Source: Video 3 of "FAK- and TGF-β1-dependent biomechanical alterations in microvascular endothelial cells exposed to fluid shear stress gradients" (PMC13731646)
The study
The authors grow confluent endothelial monolayers and use an impinging jet (3 mL/min), which sends fluid radially outward and creates spatial gradients of shear stress, to study cell movement and mechanics.

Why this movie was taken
It follows the same field before, during and after flow. A title card names dermal HMEC-1 cells; a second part probably shows brain hCMEC/D3 cells, but this is inferred from the text. Top row: static throughout. Bottom row: static 0-5 h, flow 5-25 h, static 25-35 h. Left: phase contrast with clock. Middle: migration speed map (µm/h, brighter is faster), with mean speed plotted in the inset. Right: displacement vectors (arrows enlarged, 20x in the last frame), with correlation length, a measure of coordinated motion, in the inset. Red shading in insets marks flow. One quarter of the field is shown, with the jet centre at the upper left corner; arcs are 185 µm apart. Frames every 10 min; no fluorescent marker. Scale bar 300 µm.

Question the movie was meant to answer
How do speed, direction and coordination of cell movement compare before, during and after flow, and with cells kept static?

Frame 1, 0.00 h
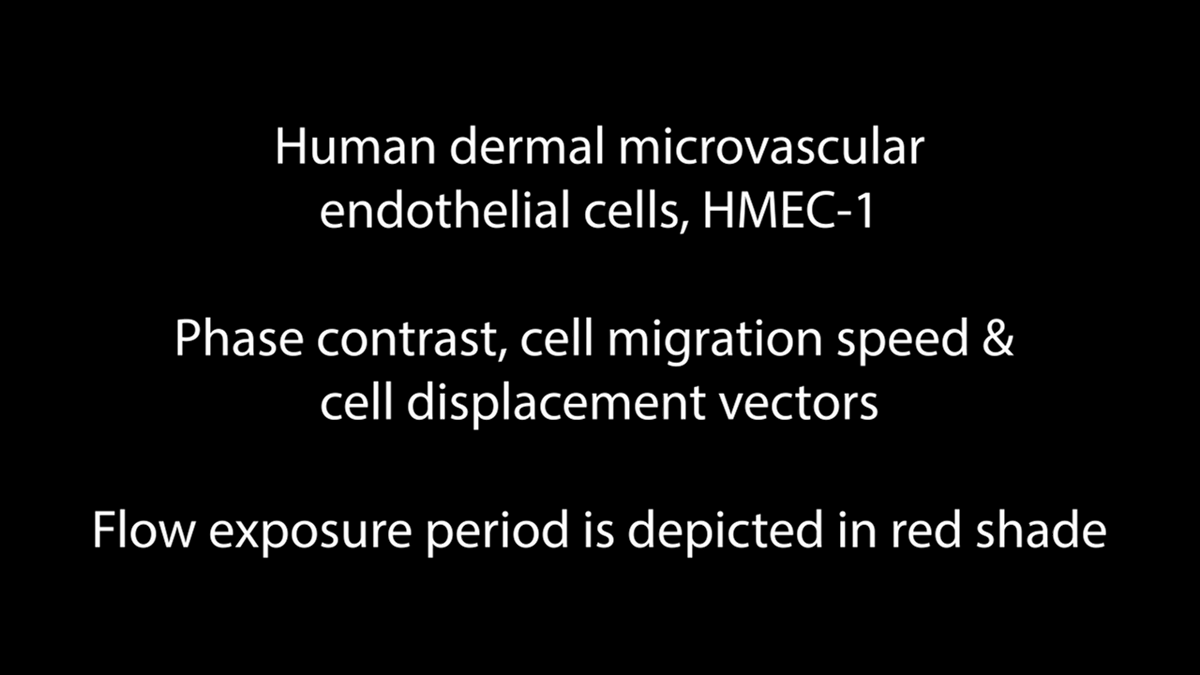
Human dermal microvascular endothelial cells (HMEC-1) are the system here, an immortalised line from the small vessels of skin, grown as a confluent sheet. In such monolayers, VE-cadherin junctions link each cell's actomyosin to its neighbours, while integrin adhesions grip the substrate, so a cell that crawls pulls on those around it. Even without flow, confluent endothelial cells usually keep shuffling, and the distance over which neighbours move together, the correlation length, reflects how forces and polarity cues pass between them.

In vessels, endothelium senses shear stress through, among others, the PECAM-1/VE-cadherin/VEGFR2 complex, Piezo1 and the glycocalyx, which feed into Rho-family GTPases and the cytoskeleton. The impinging jet adds a spatial problem: shear is near zero under the jet centre, rises steeply to a peak, then falls outward, so cells at different radii receive different cues. The experiment asks whether cells change speed, direction or coordination during 20 h of flow, and whether any change outlasts it, against a sheet kept static.

No cells are visible yet; this title card only names the line and the readouts, so the monolayer's starting state cannot be judged. By design, both sheets should begin static, giving a 5 h baseline.

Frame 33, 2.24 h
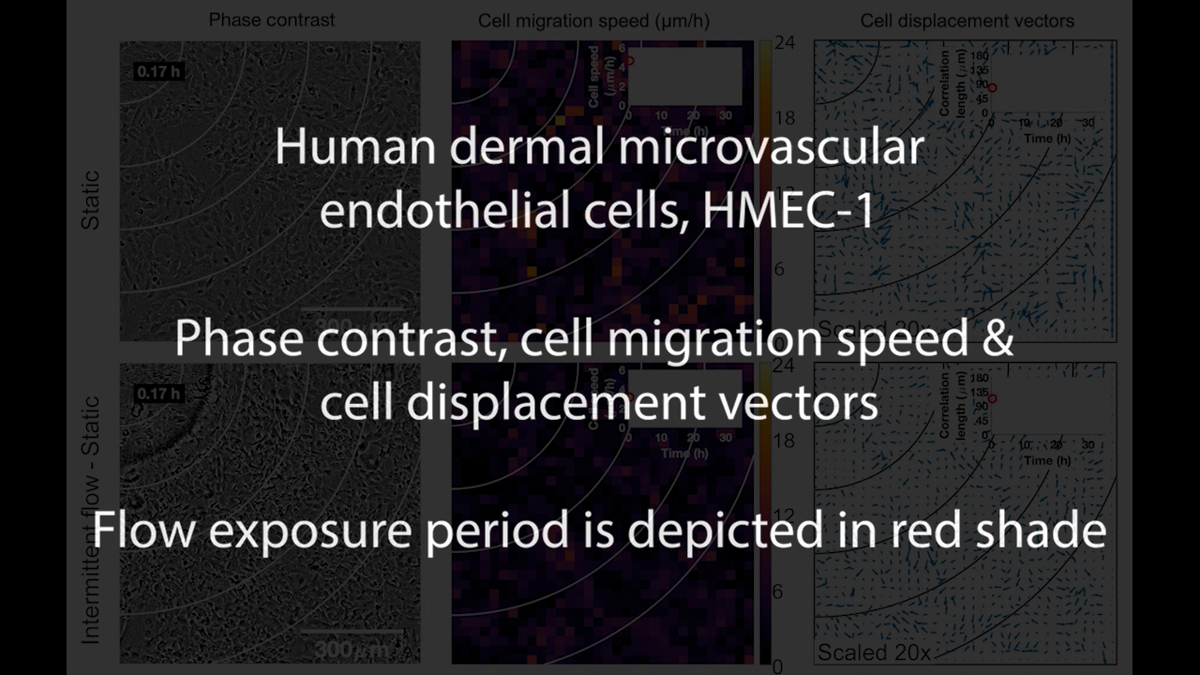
Both sheets are at their static baseline (the clock reads 0.17 h, so this is the first 10 min step rather than 2 h), and the HMEC-1 cells are already crawling without flow. Fast patches sit scattered among nearly still neighbours and displacement arrows point many ways, with no obvious radial bias. This fits cells pulling on substrate and junctions from within, each local group following its own polarity.

The two sheets do not start alike. The static control averages roughly 4.5 µm/h with a correlation length near 80 µm; the sheet awaiting flow averages about 3 µm/h with one near 115 µm. The latter looks more finely packed, so crowding may be slowing it, though one time point is noisy and the dimmed view limits judgement. Later flow effects should therefore be read against each sheet's own baseline. The dark arc around the jet centre is probably the nozzle's outline, not a wound.

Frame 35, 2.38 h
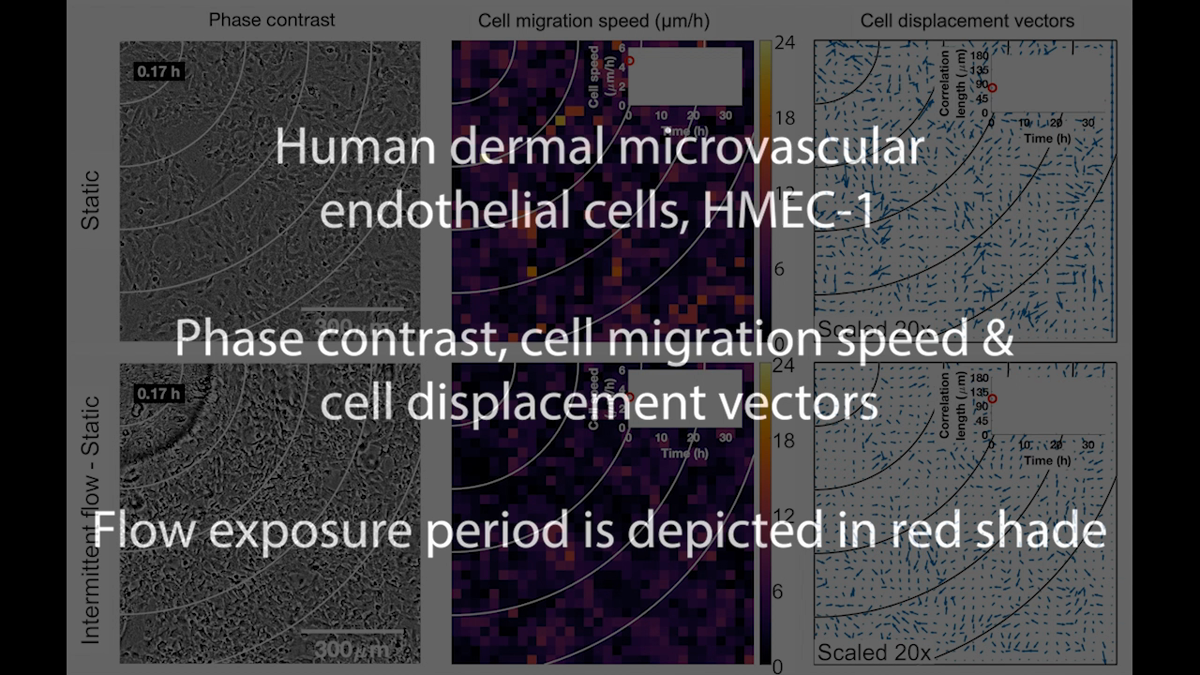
The HMEC-1 sheets have not advanced: both clocks still read 0.17 h, and the speed maps and displacement arrows are the same ones, so this remains a single 10 min baseline step before flow.

The clearer view supports the difference between the sheets. In the static control, scattered small groups move at roughly 10-18 µm/h among slow neighbours, whereas cells in the sheet awaiting flow mostly stay below about 6-8 µm/h. Slower motion with a longer correlation length would fit tighter crowding: in other confluent monolayers, cells that pack closer often slow down and move in larger groups as they approach a jammed state. That remains a guess, because the nozzle over this sheet may alter its phase contrast and exaggerate how densely packed the cells look. The slow motion does not depend on that appearance, but only the rest of the baseline can show whether it persists.

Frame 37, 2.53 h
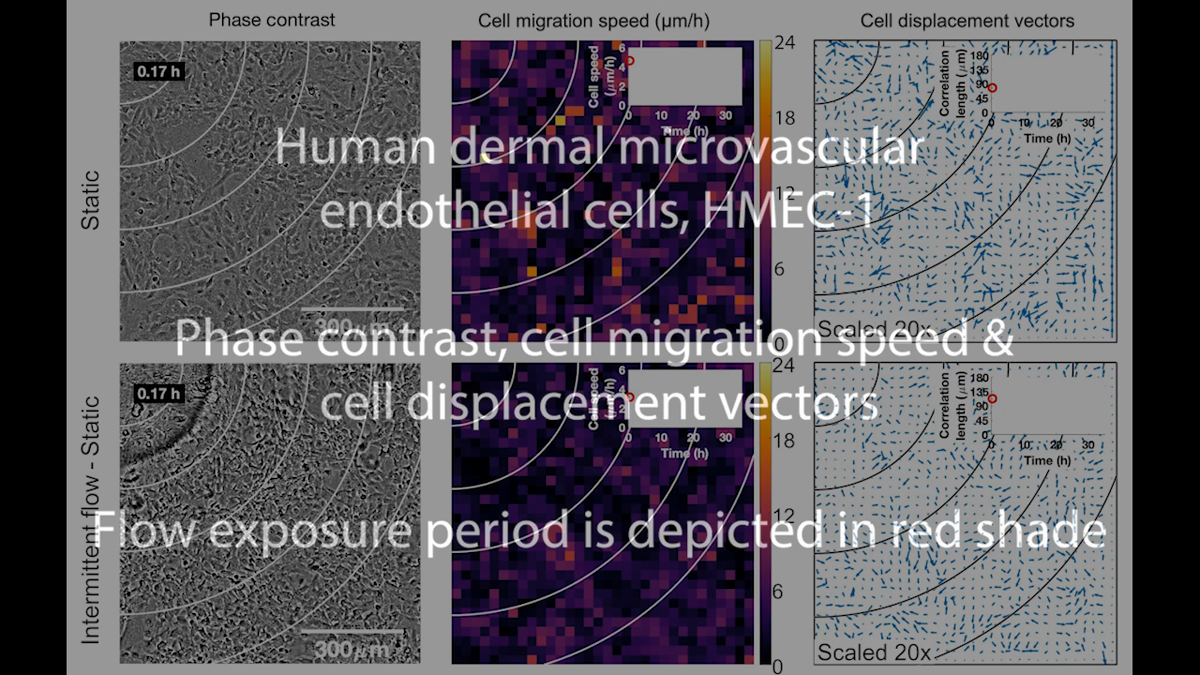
The HMEC-1 sheets have not moved on: both clocks still read 0.17 h and the speed maps, arrows and inset points are unchanged as the title fades, so no new cell behaviour can be inferred and flow has not begun.

The clearer view does help with scale. At mean speeds of roughly 3-4.5 µm/h, a cell shifts only about 0.5-0.8 µm in one 10 min step, a small fraction of its own length; even the fastest patches in the static control cover about 3 µm. Steps this small probably mix true crawling with lamellipodial ruffling, shape fluctuation and tracking error. The local, mixed directions therefore need not represent lasting polarity, and the difference in correlation length between the sheets remains provisional. Cells that are truly polarised should keep their heading over successive steps, which the remaining baseline can test.

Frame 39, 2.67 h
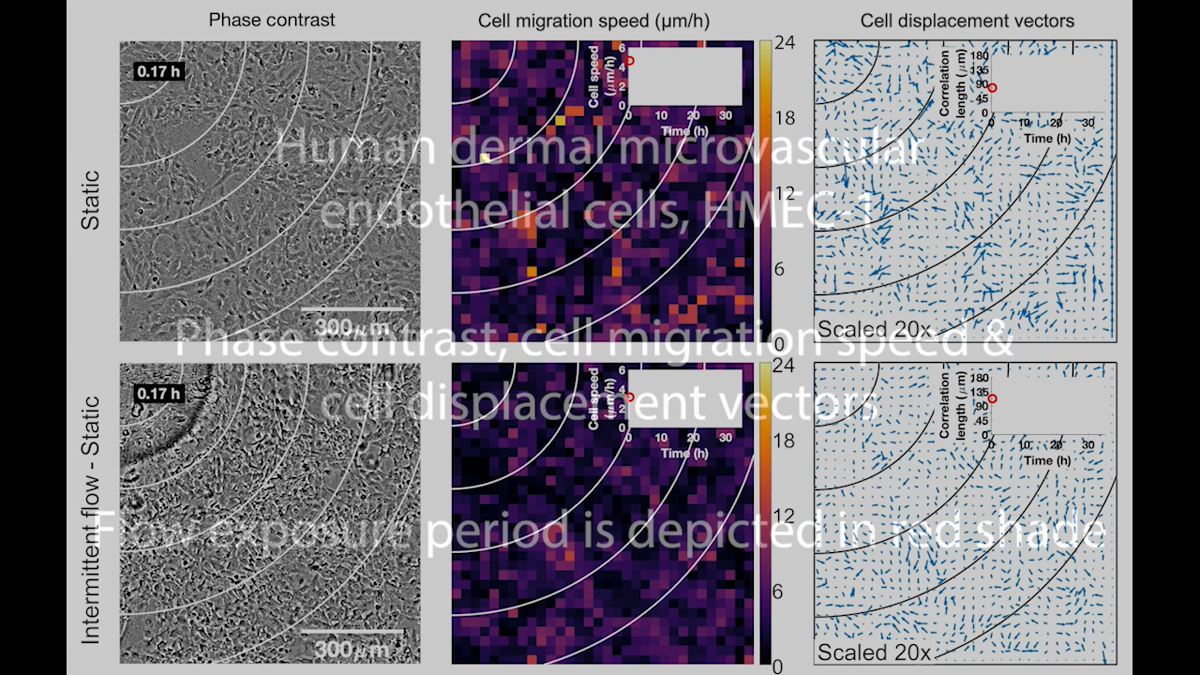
The HMEC-1 sheets show no new behaviour: both clocks still read 0.17 h, with the same speed patches, arrows and inset points, so this remains the first static step and says nothing yet about persistence or flow.

The baseline correlation lengths, roughly 80 and 115 µm, are both shorter than the 185 µm between arcs. Before flow, then, cells appear to coordinate only with nearby neighbours, probably over a few cell widths, and a group in one ring should have little influence on cells a full ring away. If that holds, cells at different radii could respond to their local shear fairly independently when the jet starts. A later rise in correlation length could mean stronger mechanical coupling through junctions, but it could also arise if many cells simply follow the same flow cue, so the arrow directions will need to be read alongside it.

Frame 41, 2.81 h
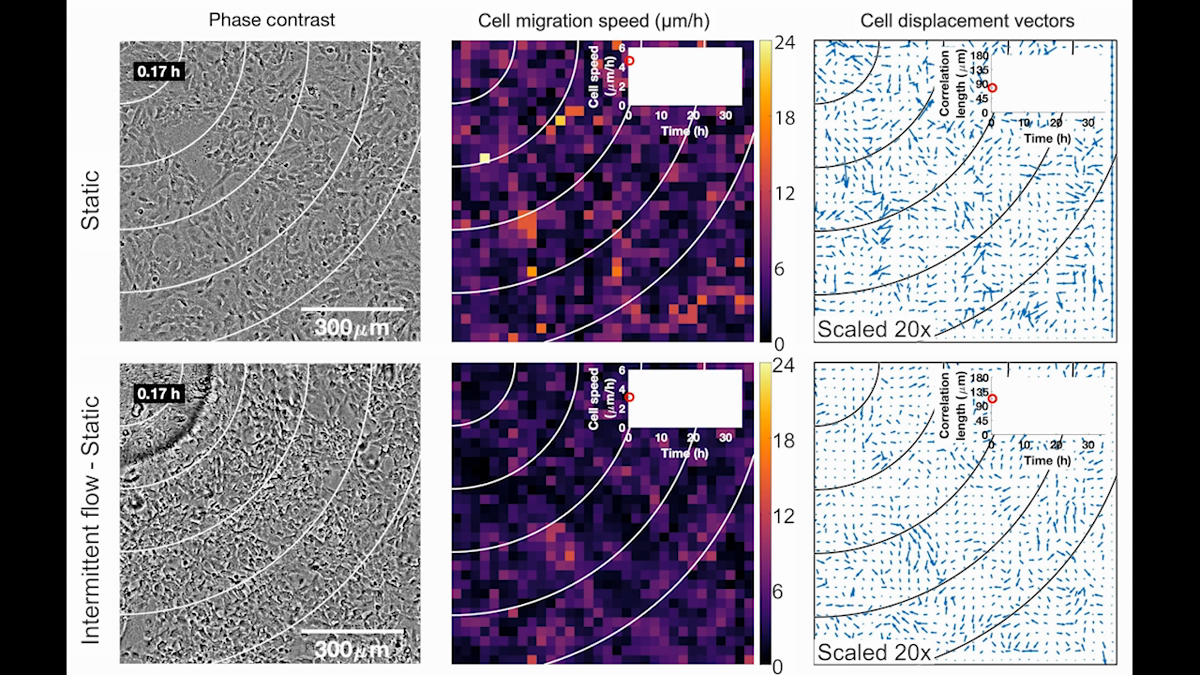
The HMEC-1 sheets are still at the same 10 min baseline step: both clocks read 0.17 h and the speed patches and arrows are unchanged, so the cells reveal nothing yet about persistence or flow.

With the title gone, the sheet awaiting flow proves less uniform than I described. A small group between the third and fourth arcs moves at roughly 10-13 µm/h, so these cells can locally reach speeds like many of the control's fast patches. Its lower average therefore seems to reflect fewer active groups, perhaps because crowding leaves most cells little room to exchange places.

Cells near the future jet centre are already among the slowest, with very short arrows. Slow movement there during flow could not by itself be credited to low shear under the jet. The nozzle may also degrade tracking in that region, so its cells are best compared with their own pre-flow motion.

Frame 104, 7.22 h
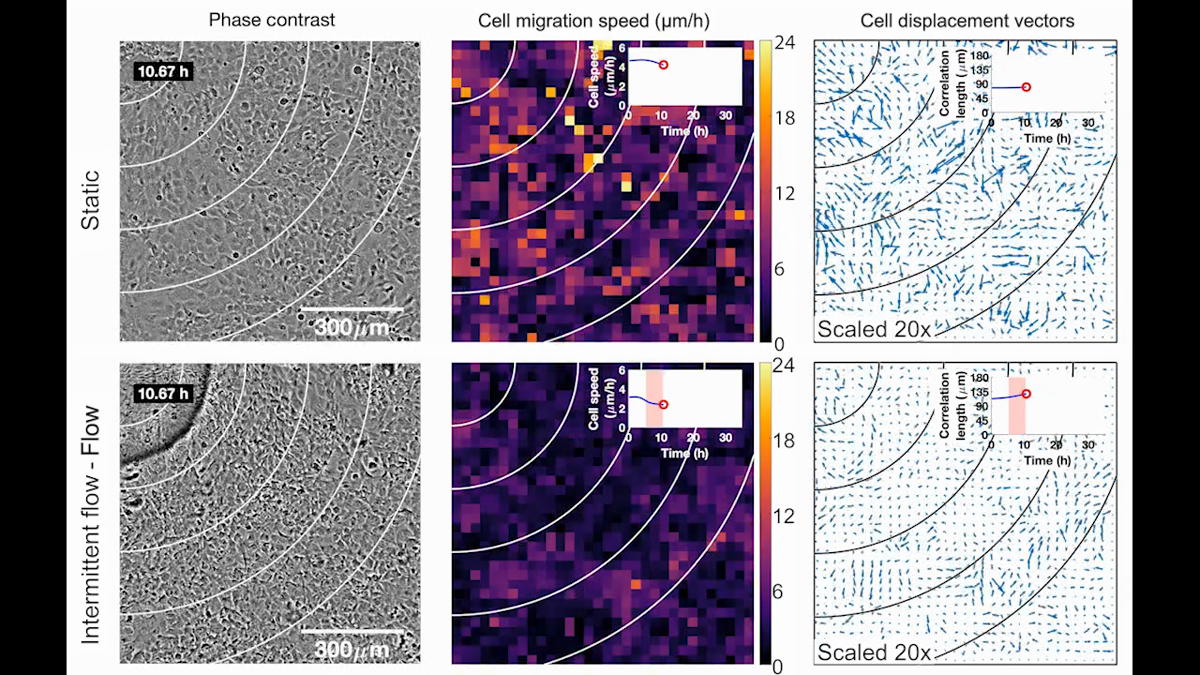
Flow brakes the HMEC-1 cells abruptly, and about 5.5 h into flow (clock 10.67 h) they remain slow and somewhat more coordinated. The speed maps hold near 4 µm/h through the baseline, fall to about 3 within 30-40 min of the jet starting, and settle near 2.8. The plotted mean blurs this into a slope from 3.2 to 2.45 that seems to begin before flow. The static sheet does not slow at the same moment; its maps ease only later, and its plotted mean slips from 4.7 to 4.2. Ageing or crowding therefore cannot explain the drop.

A change this fast fits altered protrusion or adhesion rather than new protein, though no marker shows which. Cells beyond the first arc slow by 22-29%, but those directly under the jet hardly change (about 4%). That would fit low shear there, although they started slowest and are tracked through the nozzle.

Correlation length rises from about 115 to 130 µm, against 79-82 in the control. Arrows form small local groups, and the sheet makes no net outward stream.

Control fast patches keep relocating, so bursts are transient, but the baseline gap between sheets was real.

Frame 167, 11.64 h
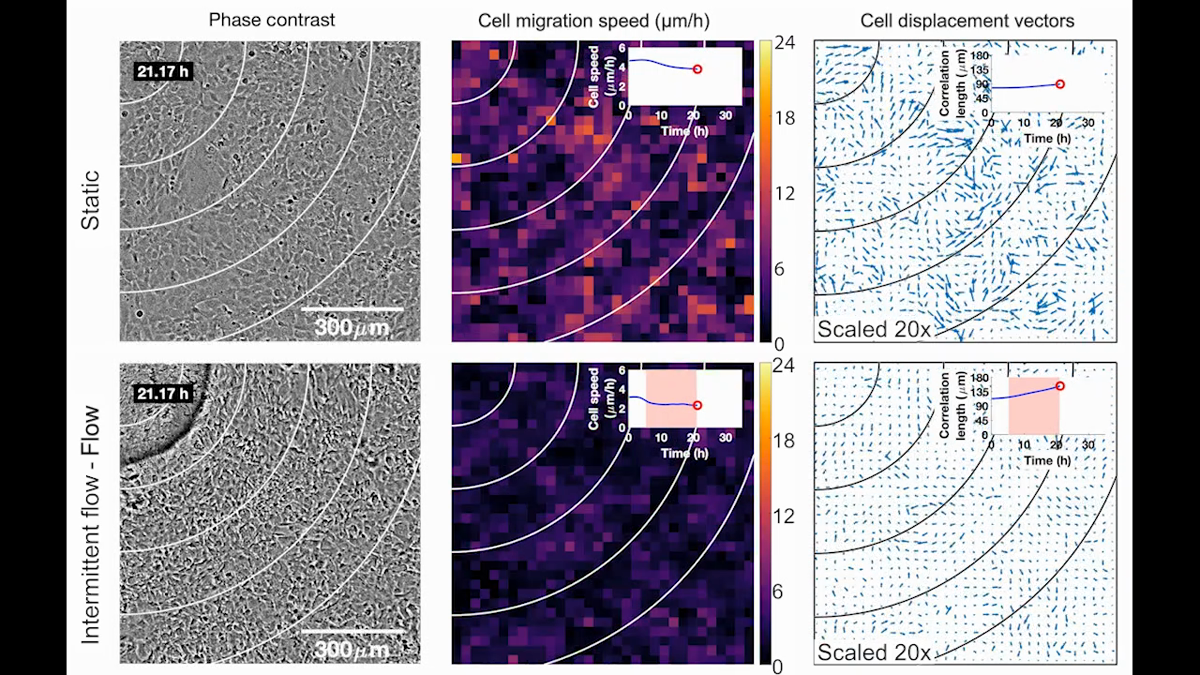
After about 16 h of flow (clock 21.17 h), the HMEC-1 cells under the jet have settled at a slow speed near 2.3 µm/h but keep becoming more coordinated: correlation length climbs steadily from about 130 to 155 µm. Coordination is therefore not just a by-product of slowing. Progressive junction strengthening or cytoskeletal remodelling could spread forces further through the sheet. Drift of the whole image is not the main cause, because most of the rise remains when the motion shared by all cells is subtracted.

The static sheet has meanwhile slowed from about 4.2 to 3.8 µm/h, with correlation edging up from about 82 to 92 µm, as expected of a maturing, crowding monolayer. Its total speed loss now nearly equals the flow sheet's in absolute terms, so the abruptness of the flow sheet's drop and its larger correlation gain are better evidence for a flow effect than the amount lost.

Local parallel groups come and go under flow. The sheet stays continuous and moves only a few micrometres in total over these hours, and cell texture shows no reliable turn relative to the jet.

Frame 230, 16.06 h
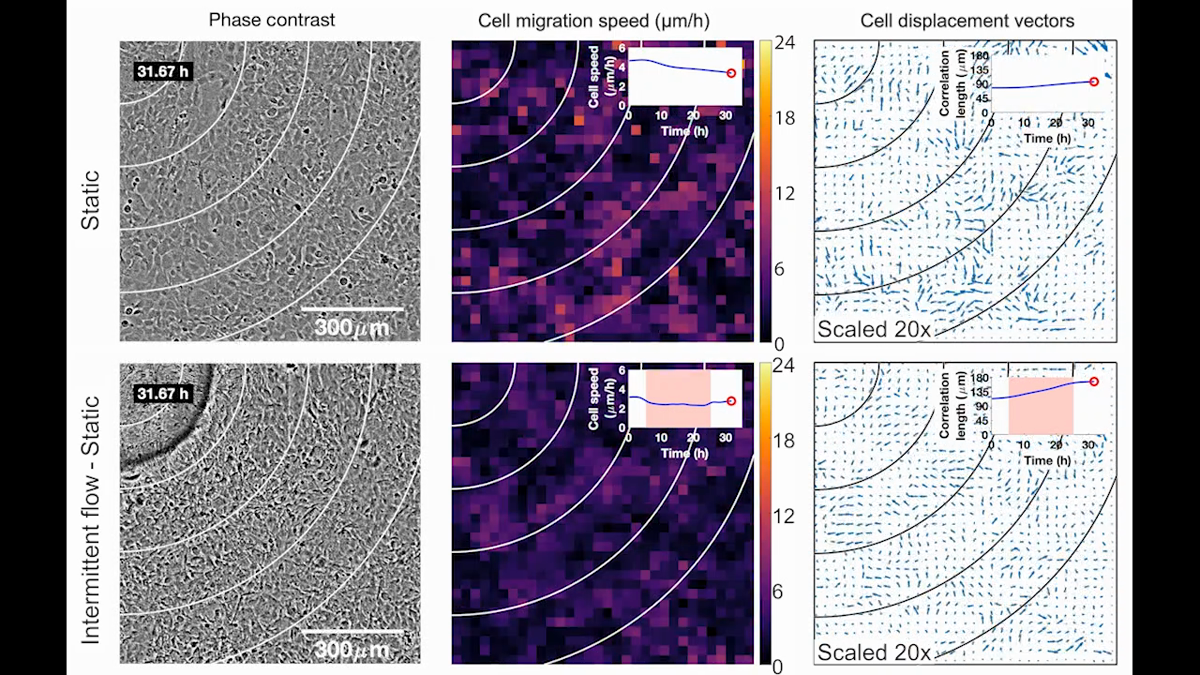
Flow stopped at 25 h, and the HMEC-1 cells under the jet have partly sped up again while staying coordinated. Their mean speed rises from about 2.25 to 2.75 µm/h, below the 3.2 baseline; in the speed maps the rise appears within about half an hour of the switch. Cells beyond the first arc regain 11-33%, whereas those directly under the jet, which had barely slowed at onset, barely change. The static sheet keeps slowing, from about 3.8 to 3.4 µm/h, so the rebound runs against maturation and strengthens the case that flow itself was the brake.

Correlation length climbs to about 168 µm, then levels off instead of falling back, while the control reaches only about 98. Speed and coordination therefore seem to respond separately. Loss of contractility is an unlikely brake: in a separate traction recording from this study, the same line under the same schedule pulls harder on its substrate during flow. Restrained protrusion or firmer adhesion fits better, with junctions and cytoskeleton remodelled for hours, though both remain guesses. A shift of 1-2 µm per step just after the switch is shared by the control, so it is not elastic recoil.

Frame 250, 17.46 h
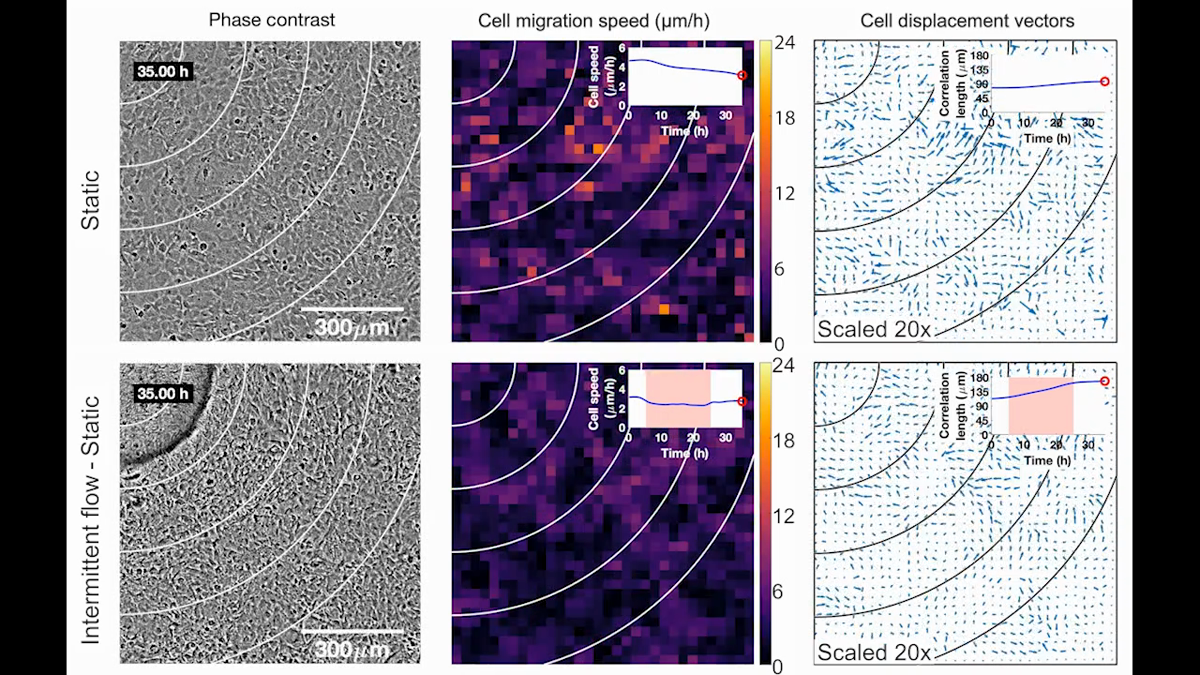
The HMEC-1 cells that had been under flow end the recording, 10 h after it stopped (clock 35.00 h), still slowly regaining speed but not coordination at its old level. Their plotted mean holds near 2.75 µm/h, against 3.2 before flow, and the speed maps edge upward to about 3.4, against 3.9-4.0 at baseline. Correlation length holds near 170 µm. A quickly fading after-effect of shear should have relaxed by now, so the coordination probably rests on something slower, such as remodelled junctions, actin or matrix, or simply tighter packing; no marker can separate these.

The static sheet slows further, to about 3.2 µm/h, with correlation near 100 µm, and its maps at the end (about 3.9) are only slightly faster than those of the recovering sheet. Crowding may therefore explain why the flow-exposed cells do not fully regain their starting speed, without requiring a lasting brake from shear. Groups in both sheets still speed up and subside between neighbouring steps, and neither sheet shows net radial motion, so the cells remain active rather than jammed. With one sheet per condition and unequal baselines, persistent coordination is suggested, not proven.

